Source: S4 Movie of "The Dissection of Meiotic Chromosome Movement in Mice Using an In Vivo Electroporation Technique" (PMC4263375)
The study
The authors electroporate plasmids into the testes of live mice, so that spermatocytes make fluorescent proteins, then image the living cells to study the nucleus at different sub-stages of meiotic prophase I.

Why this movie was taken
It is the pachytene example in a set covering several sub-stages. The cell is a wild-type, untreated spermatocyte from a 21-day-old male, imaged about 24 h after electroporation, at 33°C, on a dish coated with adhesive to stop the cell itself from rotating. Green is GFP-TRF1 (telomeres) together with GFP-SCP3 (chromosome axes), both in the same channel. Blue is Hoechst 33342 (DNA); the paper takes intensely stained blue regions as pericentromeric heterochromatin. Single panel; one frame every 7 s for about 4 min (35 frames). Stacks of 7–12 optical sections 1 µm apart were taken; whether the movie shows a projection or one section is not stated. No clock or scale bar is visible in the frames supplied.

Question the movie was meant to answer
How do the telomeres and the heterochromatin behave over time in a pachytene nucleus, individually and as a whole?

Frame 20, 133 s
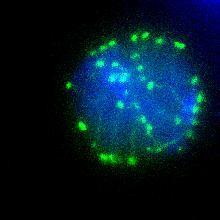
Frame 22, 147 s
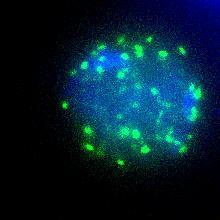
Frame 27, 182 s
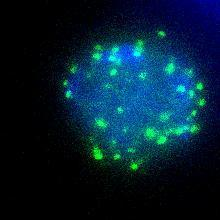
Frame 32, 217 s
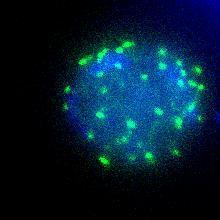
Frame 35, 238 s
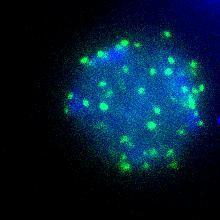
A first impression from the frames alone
Heterochromatin crescent collapses as its leading telomere springs back. From 196 to 217 s a telomere lies at the lower end of the left-rim heterochromatin, which is drawn into a crescent at 196 and 210-217 s. Between 224 and 231 s that telomere probably returns along the rim by roughly a sixth of the nuclear diameter. In the same interval the heterochromatin becomes a compact patch, with the focus on its inner side. Loss of length together with return of the end looks like elastic recoil after a pull is released. If so, pericentromeric heterochromatin would be a visible strain gauge for force on one chromosome end. One frame argues against this: at 203 s the patch is compact while the focus stays low with a gap between them. Either the link had thinned below detection, or the crescent is partly a viewing effect.

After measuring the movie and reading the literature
Dense DNA patch changes shape near roaming telomere
In one living mouse sperm-precursor cell, a patch of dense DNA at the nuclear edge lengthens into a crescent and shortens while a nearby chromosome end moves away and comes back, but most of the shortening comes before the return and other patches show no such link, so elastic snap-back is not supported.

What is untested comes first. A link between patch and telomere would need 3D length, a centromere marker, faster frames and a drug control; none is available here. The one general test I could run came out against it.

Mouse chromosomes carry their centromere near one end, so pericentromeric heterochromatin lies close to a telomere that can be moved along the nuclear envelope. The first reader saw a crescent of heterochromatin collapse as its leading telomere came back, and suggested elastic recoil.

Seen, in one patch of one cell: the patch is long at 196 s, compact at 203 s, long at 210-217 s, and about 2 um from 231 s. A bright focus leaves its lower end and returns 22 px, about 1.4 um, between 224 and 231 s. The rim foci beside the patch move 3 px in that step, and a rigid turn of the nucleus misses the telomere by 14-26 px, so its movement is its own. Integrated Hoechst varies 13-14%, as it would if the same DNA spread, or merely turned in depth.

Recoil fails on order. From 217 to 224 s the patch loses about 16 px while the telomere rises 2 px; the telomere returns one frame later. At 203 s the patch is compact with the telomere well outside. The return, 22 px, is no faster than the outward step, 21 px, and 0.2 um/s is within the paper's pachytene velocities. Skew between channels could blur this order.

Is there any link? In level, the lower tip and the telomere covary (rho about 0.8, eight frames), against 0.43 for a control focus. Step by step the correlation is only 0.29, and the one-frame lead of the tip is nearly as strong for the control focus. Across the four 7 s movies, leaving out this event, large tip moves went the same way as the nearest telomere in 16 of 32 cases, which is chance. Length changes of 25% or more make up 18% of patch steps here and 17% of 23 under nocodazole. The event may be a chance neighbour.

The source paper follows heterochromatin as a point, measures telomere speed and nuclear outline, and in what I looked at never measures patch shape; its printed frames stop at 203 s. Recoil of a telomere with a relaxing nuclear envelope is known in yeast (PMC8656277).

My reading, at 40%, is a soft cluster rearranged by telomeres moving relative to one another. A strain gauge is not supported.

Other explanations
1. Chance neighbour: a telomere passing a patch whose projected shape fluctuates (about 30%). For: 18% of signal-conserving patch steps here change length by 25% or more, 17% of 23 under nocodazole and 5% of 20 in S1; 16 of 32 at chance. Against: level correlation in this event, and C ends on the patch.

2. Viewing effect: patch turning or swivelling in depth (about 20%). For: 2D movie that looks like a projection, rotating nucleus; turning also conserves integrated signal; C ends on the inner side. Against: A-B stays near 17 px in frames 30-34 and rigid fits do not carry C. A local swivel is not excluded.

3. Elastic recoil, patch as strain gauge (about 10%). For: length is lost and the end returns. Against: most shortening comes a frame earlier; frame 30; return step 22 px is no faster than the outward step of 21 px.

Cutting across these: two different telomeres confused at 231 s (under 10%; brightness 71 then 88, old position empty, but not provable), and GFP/Hoechst time skew within a stack (could blur the order; untestable here).

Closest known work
PMC4263375 (source, opened): same cell; individual telomere movement superimposed on rotation, heterochromatin used as a position marker, nuclear outline oscillation. Differs: no patch shape.

PMC8656277 (opened, passages; nearest for recoil): budding yeast; a telomere reverses rapidly after a straight run, with nuclear elongation then rounding, called recoil, citing Conrad 2008. Same: an end goes out and back while a deformation relaxes. Differs: yeast, actin, nuclear envelope deformed and not heterochromatin, faster sampling.

PMC6823321 (opened, passages): review; concerted movement of mouse heterochromatin clusters, and Lee et al. 2015 saw heterochromatin spots merge and separate. Differs: no stretch. Lee et al. itself was not found in the searches and not read.

PMC6096571 (opened, no match for the searched words), PMC11252379 (opened, passages; plants, envelope deformation), PMC13522668 (opened; names chromosome stiffness and elasticity as a topic for future work).

Left as new: only the description that one heterochromatin patch changes length by a third or more within 7 s at roughly constant Hoechst signal.

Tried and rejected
Rigid rotation alone for the telomere's return: rejected, misses C by 14-26 px. Mis-linked telomere: not favoured. GFP bleed into blue: subtraction of 0.25 and 0.4 leaves the pattern. Brightness or focus jump: none in frames 28-35; jumps fall at frames 15-17 and 20-21.

Came out against my reading: general tip-telomere coupling, at chance outside the target (the method finds 4 of 5 in the target, so it can see the case, but nearest-focus choice and crude segmentation limit it). Nocodazole contrast: patch flicker not lower (17% of 23 against 5% of 20 in S1, 30 s interval). Step-by-step coupling in the target: weak (r 0.29). Tip-leads-telomere lag: not specific to C. Length against telomere distance: weak. The first draft's claim that the patch's tip follows the telomere was narrowed for these reasons.

